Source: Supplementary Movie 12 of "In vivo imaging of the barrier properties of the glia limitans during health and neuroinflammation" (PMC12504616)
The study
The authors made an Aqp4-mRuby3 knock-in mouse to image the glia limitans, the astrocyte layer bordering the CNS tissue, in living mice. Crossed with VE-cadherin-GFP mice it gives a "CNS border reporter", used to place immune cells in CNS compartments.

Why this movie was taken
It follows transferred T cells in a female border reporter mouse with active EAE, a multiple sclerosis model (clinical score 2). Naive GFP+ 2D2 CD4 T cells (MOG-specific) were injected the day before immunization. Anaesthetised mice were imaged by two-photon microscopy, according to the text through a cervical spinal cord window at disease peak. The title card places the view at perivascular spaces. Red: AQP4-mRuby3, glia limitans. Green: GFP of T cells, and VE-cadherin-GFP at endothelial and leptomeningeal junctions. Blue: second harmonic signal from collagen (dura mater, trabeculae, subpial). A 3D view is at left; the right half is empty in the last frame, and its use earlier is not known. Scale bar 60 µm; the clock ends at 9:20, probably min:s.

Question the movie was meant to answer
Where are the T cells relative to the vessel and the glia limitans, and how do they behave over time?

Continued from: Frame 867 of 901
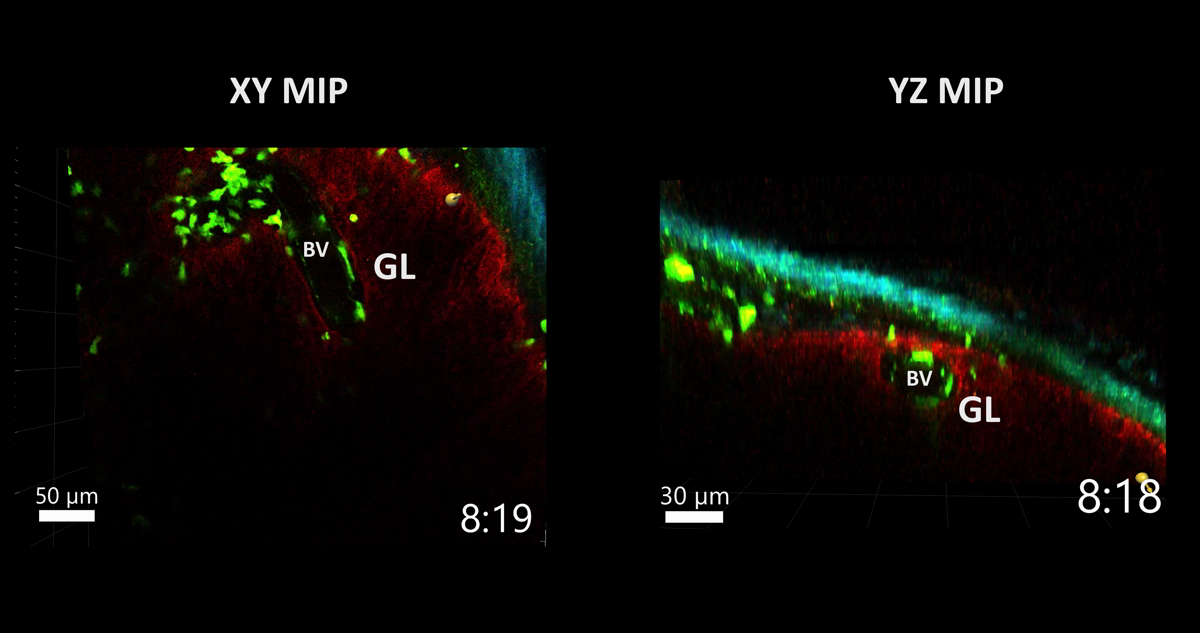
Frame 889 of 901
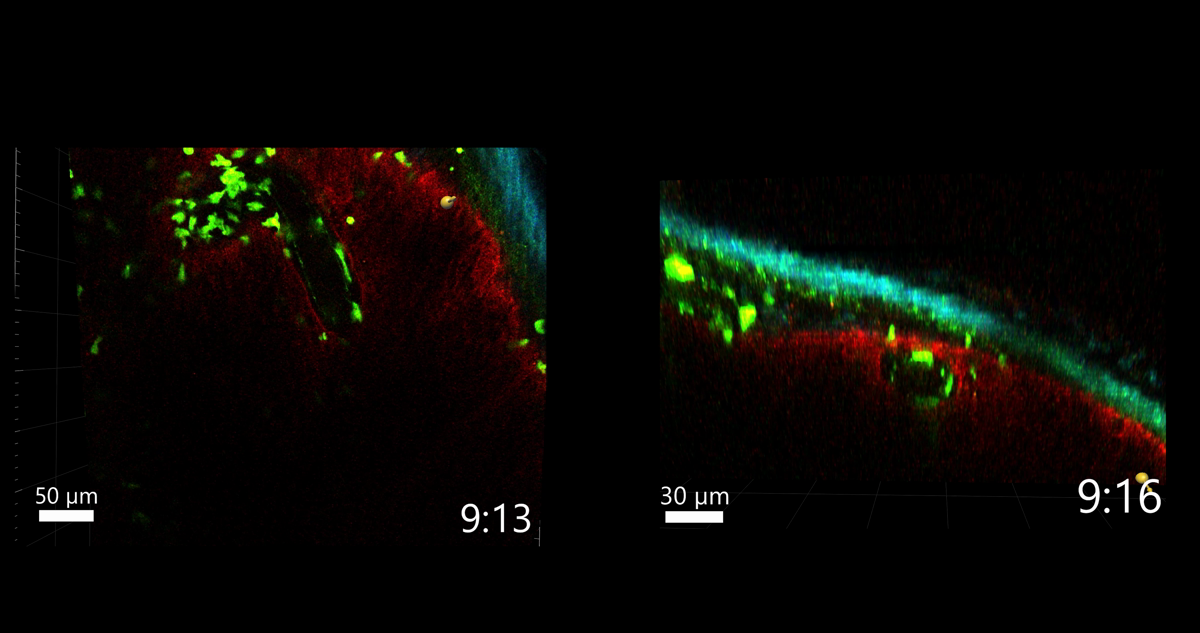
The T cells, vessel and glia limitans show no new change: from 8:19 to 9:13, every cell in the group at the vessel mouth and along the sheath keeps its outline, and the slight shift of the whole section is a change of viewpoint. This is probably the last volume held on screen, so the T cells cannot be called arrested after minutes of steady rearrangement.

With the label gone, the middle of the vessel lumen can be seen, and it holds no obvious T cell. In the depth view, T cells line the top and one side of the lumen, within the AQP4 ring. The one at the side lies just outside a thin endothelial seam, which makes it perivascular; at the top no seam can be traced, so the luminal face is not excluded there.

The narrow T cell at the surface glia limitans shows no further entry. Over about nine minutes, then, T cells mainly patrol the border spaces, while at least one crawled for several minutes in tissue beyond both AQP4 layers. No cell was resolved crossing. Retention by the glia limitans or by antigen-presenting cells could explain why most stay in the border spaces, but rare or slow entry would be missed.

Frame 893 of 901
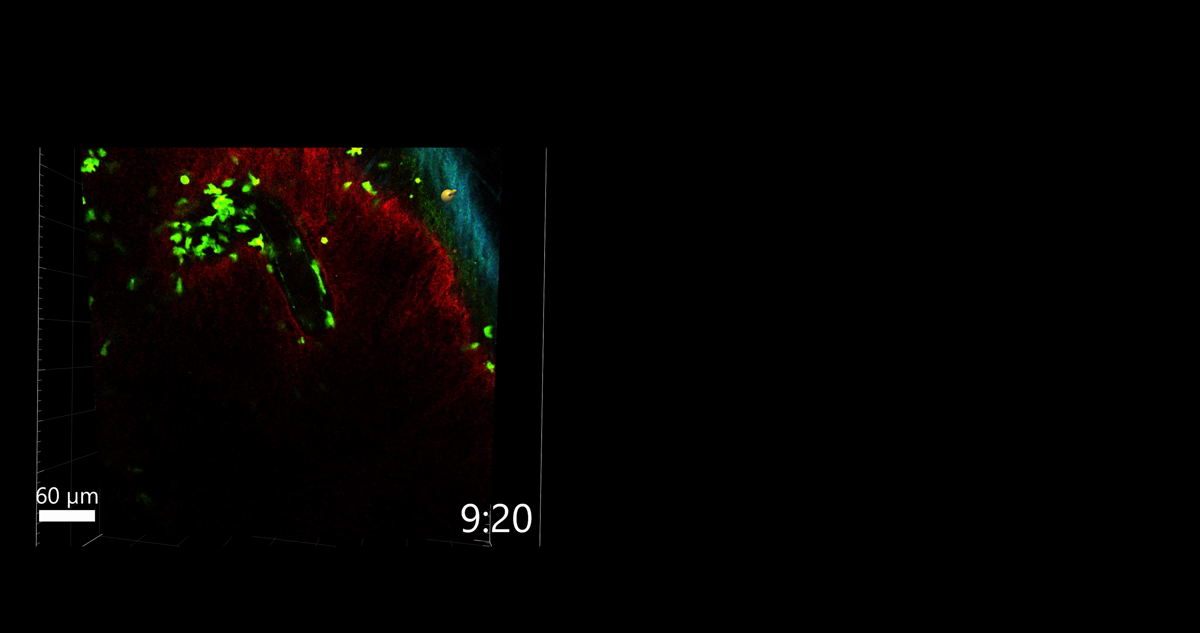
The T cells, vessel and glia limitans show no new change from 9:13 to 9:20: the group at the vessel mouth and the cells lining the wall keep their outlines, and the section is only redrawn to show more tissue. This held volume says nothing about arrest.

The wider view shows AQP4 signal also on the far side of the mouth group, so at this depth these T cells lie in a recess walled by glia limitans. Shallower sections at 0:00 showed the same recess opening into the space crossed by collagen trabeculae, so it is most simply a funnel where the subarachnoid space continues into the perivascular space, although no T cell was followed through it. Other T cells lie along the edges of the field, so the infiltrate is not confined to this vessel.

The fixed round body beyond the sheath has a similar smooth, round counterpart near the mouth group. Both could be dying cells or autofluorescent debris, so neither is good evidence of parenchymal invasion; the T cell that crawled through the tissue wedge is much better evidence. Patrolling within border spaces remains the main behaviour, with no crossing resolved.

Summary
In EAE, T cells reaching the spinal cord meet two barriers: endothelium and the glia limitans formed by astrocyte endfeet. From other work, T cells between them can be restimulated by antigen-presenting cells before entering the parenchyma.

At 0:00, many MOG-specific T cells already occupied the leptomeninges. Sections showed others packed around a vessel about 40 µm wide, mostly between its VE-cadherin seam and AQP4 sheath. A dense group filled the vessel's mouth, an AQP4-walled recess that opens into the subarachnoid space. At least one T cell already lay outside the sheath and beneath the surface glia limitans.

New volumes then arrived about once a minute, with held images between. The T cells changed shape and position at each renewal while vessel and glia limitans held nearly still. From about 1:04 to 8:19 the mouth group merged and separated repeatedly, and cells along the wall lengthened, slid and redistributed. Between about 3:13 and 6:18 a T cell crawled roughly 24 µm through the tissue wedge beside the vessel, near 8 µm/min, outside both AQP4 layers. Other T cells came and went at the AQP4 lines, with no resolved crossing. The unchanged cells from 8:19 to 9:20 were the last volume held, not arrest. Patrolling of the border spaces, with a few cells beyond them, fits best.

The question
The movie answers this partly. Position is fairly clear: most T cells around the labelled vessel lie between the endothelial seam and AQP4 line (frames 535, 669, 819), and many others occupy the subarachnoid space (423). In the depth view, one wall-hugging cell lies about 3 µm outside a seam that stays in place, which makes it perivascular (819–867); cells over the vessel's top are less certain. One motile T cell is placed outside both AQP4 layers by two perpendicular views (773–819) and was already in that wedge, or replaced a cell there, at 0:00 (559). It is probably parenchymal, although a small vessel's perivascular space is not excluded and its entry was not seen.

Behaviour is shown more coarsely. T cells crawl and rearrange locally, but only nine volumes about a minute apart prevent reliable speeds for most cells or contact times. No crossing of either barrier was resolved, so rare or slow invasion is not excluded.

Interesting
1. The mouth group persists although its members rearrange. It may be a niche where antigen-presenting cells briefly hold T cells, or simply a crowded funnel between subarachnoid and perivascular spaces. The pattern is clear, its cause uncertain. Label CD11c or MHC class II cells, image every 10–15 s with a T cell calcium or NFAT reporter, and block MHC class II.

2. One T cell crawls beyond the AQP4 layers while most stay inside, and other T cells touch, bridge or flatten against the AQP4 lines. A few may pass the glia limitans where it is locally open, or the wedge cell may follow a vessel too small to see. Confidence that it moves is high, that it is parenchymal moderate. Use faster, thinner stacks with a vessel dye, stain laminin in the same spot afterwards, and test whether inhibiting MMP-2 and MMP-9, which have been implicated in T cell interactions with the glia limitans (PMC8899531), alters such crossings.

3. A smooth, round body about 8 µm across stayed fixed beyond the sheath while T cells moved, and a similar one lay near the mouth group. They could be dying T cells, cells engulfed by phagocytes, or autofluorescent debris; confidence in any one is low. Spectral imaging, an apoptosis reporter and labelled microglia or macrophages would separate these.

